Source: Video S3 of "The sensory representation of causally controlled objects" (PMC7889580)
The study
Head-fixed mice, free to run on a wheel, are trained on a brain machine interface. Wide-field calcium signals from two small cortical regions set the position of a visual cursor in real time, and bringing it to a target earns a soya milk reward.

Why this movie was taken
It is a continuous recording from a training day when new control regions were introduced. Mice express GCaMP6s in CaMKII+ pyramidal neurons; dorsal cortex is imaged through the skull at 40 Hz, and one of every 3 frames is shown. Top: running velocity, lick bouts, dF/F in region 1 (R1, blue) and region 2 (R2, green), and R1-R2 (bottom black trace); axis in minutes. Vertical bars: cyan, trial start; magenta, target hit; black, end of failed trial (30 s limit); red, current time. Middle: reconstructed cursor position (target is 8, held 300 ms; no cursor between trials). Bottom: cortical dF/F map, colour scale 0 to just above 0.02, with R1 (blue box) and R2 (green box). No spatial scale is given.

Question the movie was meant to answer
How do activity in R1, R2 and the rest of dorsal cortex, and the trial outcomes, behave over a session with new control regions?

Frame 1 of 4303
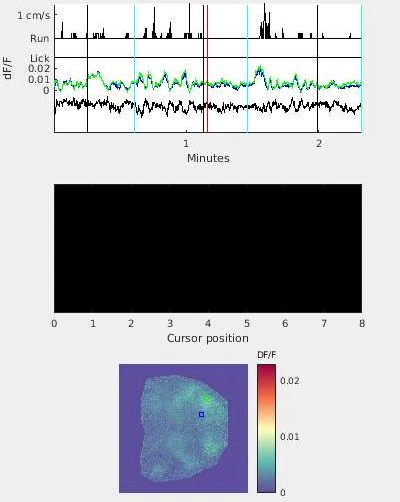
The mouse's dorsal cortex is wired into a closed loop: population activity in two small patches, R1 and R2, moves a cursor the animal sees, and a target hit earns milk. GCaMP6s in CaMKII+ pyramidal neurons brightens as calcium enters firing cells. Each dF/F value therefore pools many neurons and their processes, smoothed over hundreds of milliseconds by the slow indicator. R1 and R2 lie close together in one hemisphere, probably in frontal motor cortex. Nearby areas normally share input and arousal-related drive, so if the cursor depends on R1-R2, as that trace suggests, the mouse must uncouple them. The recording tests whether it can do so with newly assigned regions, and what the rest of cortex does meanwhile.

Right now the cortex is quiet between trials. A trial has just timed out, no cursor is shown, the wheel is still, and both regions sit near 0.005. Only faint patches stand out, near R2 and roughly opposite it in the other hemisphere, hinting at bilateral coupling. In the roughly two minutes plotted, R1 and R2 rise and fall almost together, some peaks coinciding with running, while their difference changes little. All three trial ends are failures and no licks appear, consistent with control not yet established.

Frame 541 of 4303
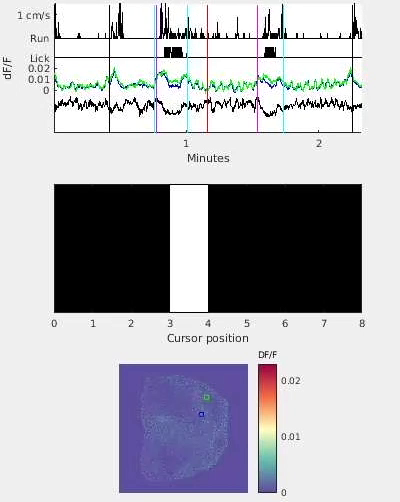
The mouse now sometimes drives R1 far enough above R2 to reach the target. Over about seven minutes on the trace clock it made five hits and six timeouts: three hits in a row, then three timeouts, then a hit about a second into a trial. Such streaky success could be early control or spontaneous fluctuations crossing threshold.

R1-R2 peaks at the hits, supporting a difference rule, then sinks as the animal licks and often runs, with R2 staying above R1. R2 is probably recruited more by reward consumption and movement. When running accompanies broad cortical activation, paired patches brighten in both hemispheres, one close to R2, strengthening the case for bilateral coupling. The cursor can stay mid-range whether cortex is strongly active or quiet, because shared activity cancels.

Currently, about nine seconds into a new trial, dF/F is near zero everywhere and the cursor sits at 3–4, short of target.

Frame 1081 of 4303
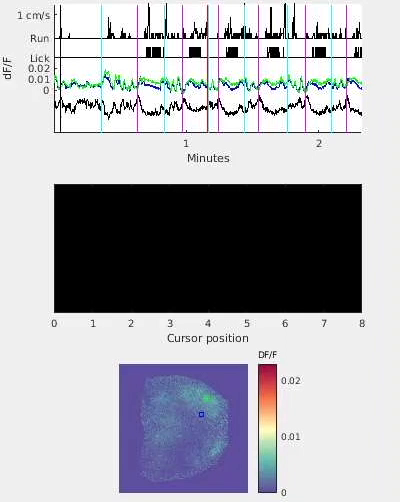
Control has become streaky but, at its best, much more reliable. Since the last note the mouse made six hits and six timeouts, including five timeouts in a row. Two hits ended that run, and the trace ahead shows four more, most within about 5–8 seconds of trial start. This fits improving control, though renewed engagement could also produce such a run.

Several hits in this run come when both regions have fallen near baseline, so R2 probably quiets more than R1 rises; "drives R1 above R2" was too specific. During one failed trial, strong paired frontal activation included R2 and left the cursor at only 2–3.

R1-R2 begins falling at each hit, seconds before licking, and stays low through it. Yet a long unrewarded lick bout with running during the failures barely moved it. That weakens movement as the cause of R2's excess and favours a response to the outcome or milk.

Now, between trials, frontal cortex around R2 and its counterpart in the other hemisphere stay faintly and almost equally active while the rest is near baseline, so this residue is a shared bilateral state, not something special to R2.

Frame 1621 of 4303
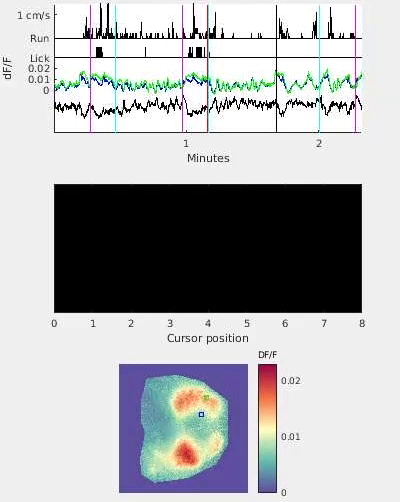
Control has been strongest in this interval, though it remains streaky. The mouse made ten hits and four timeouts: four hits, one timeout, four hits, three timeouts, two hits. Several successes in the second run took only 3–7 seconds, but the last two took roughly 22 and 30. Running thinned and licking stopped during the three timeouts, so waning engagement or satiety may have contributed. The cursor still wandered in the failed trials, from 1–2 up to 6–7, so those trials include near misses; in one, paired frontal activation around R2 held it at 2–3. One hit came seconds after both regions peaked near 0.02 and plunged together, again fitting R2 quieting more than R1.

I discounted movement too quickly: R1-R2 also dips briefly without licking, during running bursts and after some timeouts, so R2's excess cannot depend on milk alone.

Now, about 12 seconds after a hit, licking is ending. Strong paired patches, probably sensorimotor cortex, extend forward to R2 more than to R1, which fits the low difference. The opposite hemisphere is stronger, so bilateral coupling is not symmetrical.

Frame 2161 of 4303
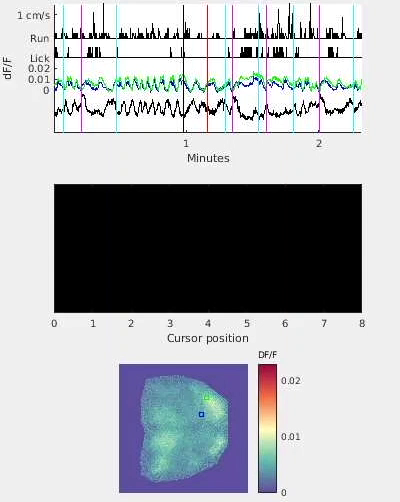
The mouse now controls the cursor far more reliably. After an early timeout, it made 18 hits in a row before the latest timeout, and three more follow in the trace ahead. Early hits in the run sometimes took over 15 seconds, while the last six took about 2–8. This makes chance crossings unlikely to explain all the success, and the resumed licking argues against lasting satiety.

A cortical pattern now accompanies success. In most maps caught within a second of a hit, frontal and sensorimotor cortex around R2 fall quiet in both hemispheres while posterior, probably visual, cortex stays active. R2 therefore seems to fall with a large bilateral network, and R1, nearer the midline, falls less.

R1-R2 swings more widely although joint peaks are smaller, so the regions have probably partly uncoupled. In the latest failed trial the difference cycled roughly every 4 seconds, rising as R2 dipped more than R1. These may be repeated attempts that fell short of a sustained hold, but slow arousal or blood-flow rhythms could contribute. A few hits came within 1–2 seconds of trial start, R1-R2 sometimes rising before the cursor appeared.

Now, 11 seconds after that timeout, frontal patches persist weakly on both sides with R2 at the edge of one, and the strong sensorimotor activation is absent.

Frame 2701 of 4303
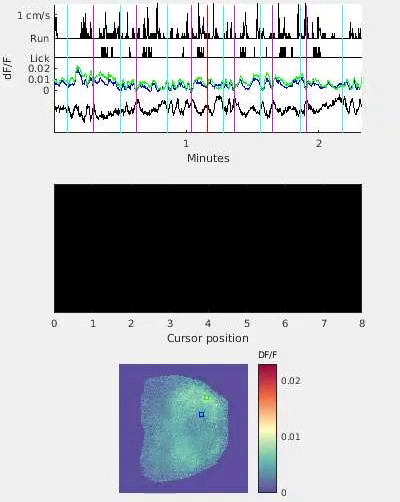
Control is now consistently reliable: over about 7.5 minutes the mouse made 20 hits and one timeout, against the early runs of failures. Several hits came within 1–5 seconds of trial start, when R1-R2 was already rising, so those may partly reflect well-timed spontaneous recovery.

The lapse looks like disengagement rather than lost skill. Before it, licking was sparse after one hit, and the next hit took about 23 seconds. After that second hit, licking and running waited roughly 13 seconds, starting as the next cursor appeared. R1 and R2 then jumped together towards 0.02, and R1-R2 stayed mid-range until timeout. Shared arousal or movement drive probably swamped the difference, though late milk drinking could contribute. Three hits followed within 7–11 seconds each, so the ability persisted.

Now, a few seconds after a hit and just after licking, cortex is only weakly active, slightly more in frontal and sensorimotor areas on both sides. Maps caught 2–5 seconds after other hits show those paired areas much more active, about 0.009 against 0.004 at 5–8 seconds. A strong but short-lived response therefore usually follows the hit, and the current map catches its decline.

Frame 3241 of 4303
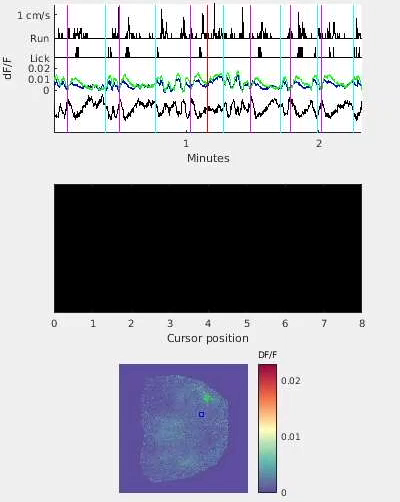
Control stays reliable, with 18 hits and one timeout in about 7.5 minutes, but the timeout differs from the last lapse. The mouse did not lick and ran in weak bursts that thinned out, and R1 and R2 stayed low. The difference still cycled every 3–4 seconds and carried the cursor from 1–2 up to 5–6 and back. It sat at 1–2 when only frontal cortex near R2 and its counterpart was active, and at 4–5 when frontal cortex was quiet and posterior cortex active. Frontal quiet alone is therefore not enough: a hit needs a larger, held separation of R1 from R2. The animal then barely moved, and the next hit took about 25 seconds before fast hits resumed, so engagement probably waned.

R1-R2 often drops after a hit and climbs between trials, probably as R2's outcome- or movement-related activity fades. That climb gives no guarantee: one difference fell with running just as the cursor appeared, delaying the hit to about 16 seconds. Another trial began with strong paired sensorimotor activation and the cursor at 2–3, yet succeeded within about 11 seconds.

Now, 8 seconds after a hit, the whole cortex is near baseline, R2 included, so the post-hit activity has faded.

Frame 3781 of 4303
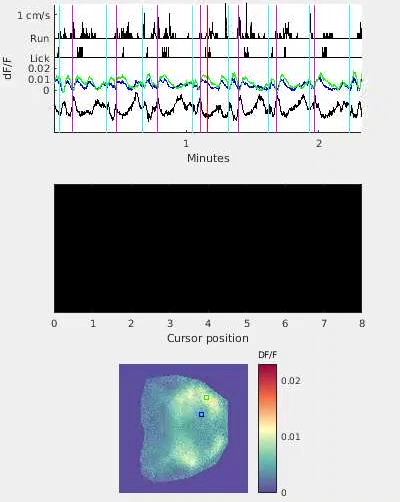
The mouse keeps reliable control, making 18 hits and one timeout in about 7.5 minutes, with 13 hits in a row since the failure and the last four taking only about 3–7 seconds each.

The timeout is a quieter lapse than the previous one: running nearly ceased, licking was absent, R1 and R2 stayed low and close together, and the difference no longer cycled clearly. This suggests a disengaged or low-arousal state in which the regions barely fluctuate, leaving little difference to exploit. Running resumed early in the next trial, both regions swung more widely, and a hit followed within about 10 seconds, so the skill survived.

One hit had no lick bout after it. R1-R2 still fell within two seconds, but shallowly, and recovered by about seven; at six seconds cortex was nearly silent except faint frontal patches at R2 and its counterpart. Licking is therefore not needed for the drop, though licking or milk consumption may deepen and prolong R2's excess.

Now, three seconds after a hit, licking has just begun. Paired sensorimotor patches are active on both sides, reaching R2 more than R1, and R1-R2 has already dropped, so licking probably sustains this state rather than starting it.

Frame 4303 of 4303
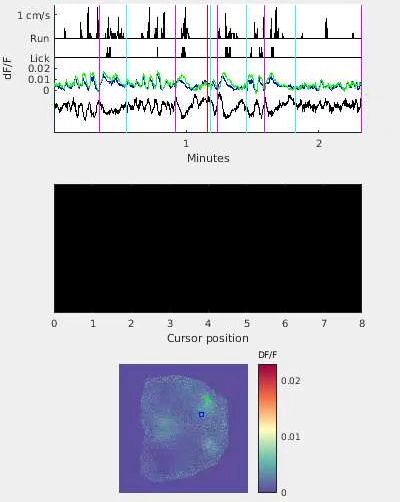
The mouse keeps its control but lapses again: seven hits, three timeouts in a row, then four hits. During the first two timeouts licking was absent, running was sporadic, and R1 and R2 stayed low and close. The cursor could still sit at 1–2 with most of cortex nearly silent, when faint patches remained in frontal cortex around R2 and on the opposite side. A small bilateral residue is probably enough, because R2 sits in it more than R1. In the third, running was vigorous and both regions surged together towards 0.02, so immobility cannot explain the whole lapse. Fluctuating engagement is more likely, perhaps with fatigue or satiety.

After recovery, hits mostly came slowly, about 5, 15, 21 and 22 seconds into their trials. R1 and R2 cycled together every 3–5 seconds, sometimes with running bursts, and at least one hit arrived in a joint trough, again favouring R2 quieting more than R1.

Now, about 14 seconds after a hit, cortex is near baseline apart from faint frontal activity on both sides, no stronger at R2 than at R1, which fits the recovered R1-R2. The trace ahead shows hits about 3 and 8 seconds into trials, then one near the 30-second limit: skill persists, performance varies.

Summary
The mouse's cortex and its visual cursor form a closed loop: pooled calcium activity of pyramidal neurons in R1 and R2 moves the cursor, apparently through R1-R2. Because shared activity largely cancels, the mouse must separate two regions that usually rise and fall together. On the trace clock, it made 11 hits and 12 timeouts in the first 15 minutes, 10 hits and 4 timeouts by about 23 minutes, then 74 hits and 5 timeouts to about 53 minutes. Three timeouts in a row interrupted the last interval (11 hits, 3 timeouts).

Hits share a cortical sequence. In the last second before a hit, frontal and sensorimotor cortex, including R2, quiets in both hemispheres while posterior, probably visual, cortex stays active; R1 falls less. Activity then spreads, R1 rebounding before R2. By 2–5 seconds paired sensorimotor and frontal patches dominate, R1-R2 is low and licking begins; the difference recovers over roughly ten seconds.

Some brightness at R2 on quiet maps is its box outline. Where real residual activity remains, it is usually faint and shared with the opposite frontal cortex.

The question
The movie answers much of this. Outcomes are clear: failures dominate early, hits are streaky by frame 1081, and control is reliable from about frame 2161 to 3781, with lapses by 4303. R1 and R2 remain strongly correlated, but their difference swings more widely and peaks at hits. Elsewhere, posterior cortex exceeds sensorimotor cortex in 23 of 29 maps caught within a second of a hit (1721, 2049, 3049), against about 40% of other in-trial maps, and this reverses after reward. A companion hit-centred movie with similarly placed regions shows the same order. Early hits are too sparsely sampled here to say whether the pattern was learned. The movie cannot separate learning from changing engagement, show that control is intentional, or say whether posterior activity is a response to the cursor. That would require passive cursor replay and other sessions.

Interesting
1. R2 seems to be lowered by quieting a whole bilateral frontal and sensorimotor network, not R2 alone: average dF/F around it falls from about 0.006 to 0.002 before hits, R1's from about 0.005 to 0.003. I am fairly sure of the pattern, not of its cause; holding still is one explanation. Track face and body movements, then reverse the rule.

2. R1-R2 falls within about two seconds of the hit, whereas licking starts about three seconds after it, and the fall also follows the one hit without licking (frame 3594). This could reflect the outcome, movement preparation or loss of the cursor. The timing is fairly sure, the cause uncertain. Omit rewards and give unexpected milk.

3. In two failed trials the difference cycled every 3–4 seconds (just before frame 2161; near 2801), whereas other lapses were flatter with little running or licking (near 3401 and 4041). These may be repeated attempts versus disengagement; this is speculative, since a blood-flow or arousal rhythm could produce the cycles. Measure pupil size and haemodynamics-corrected fluorescence, and compare cycling with and without a controllable cursor.

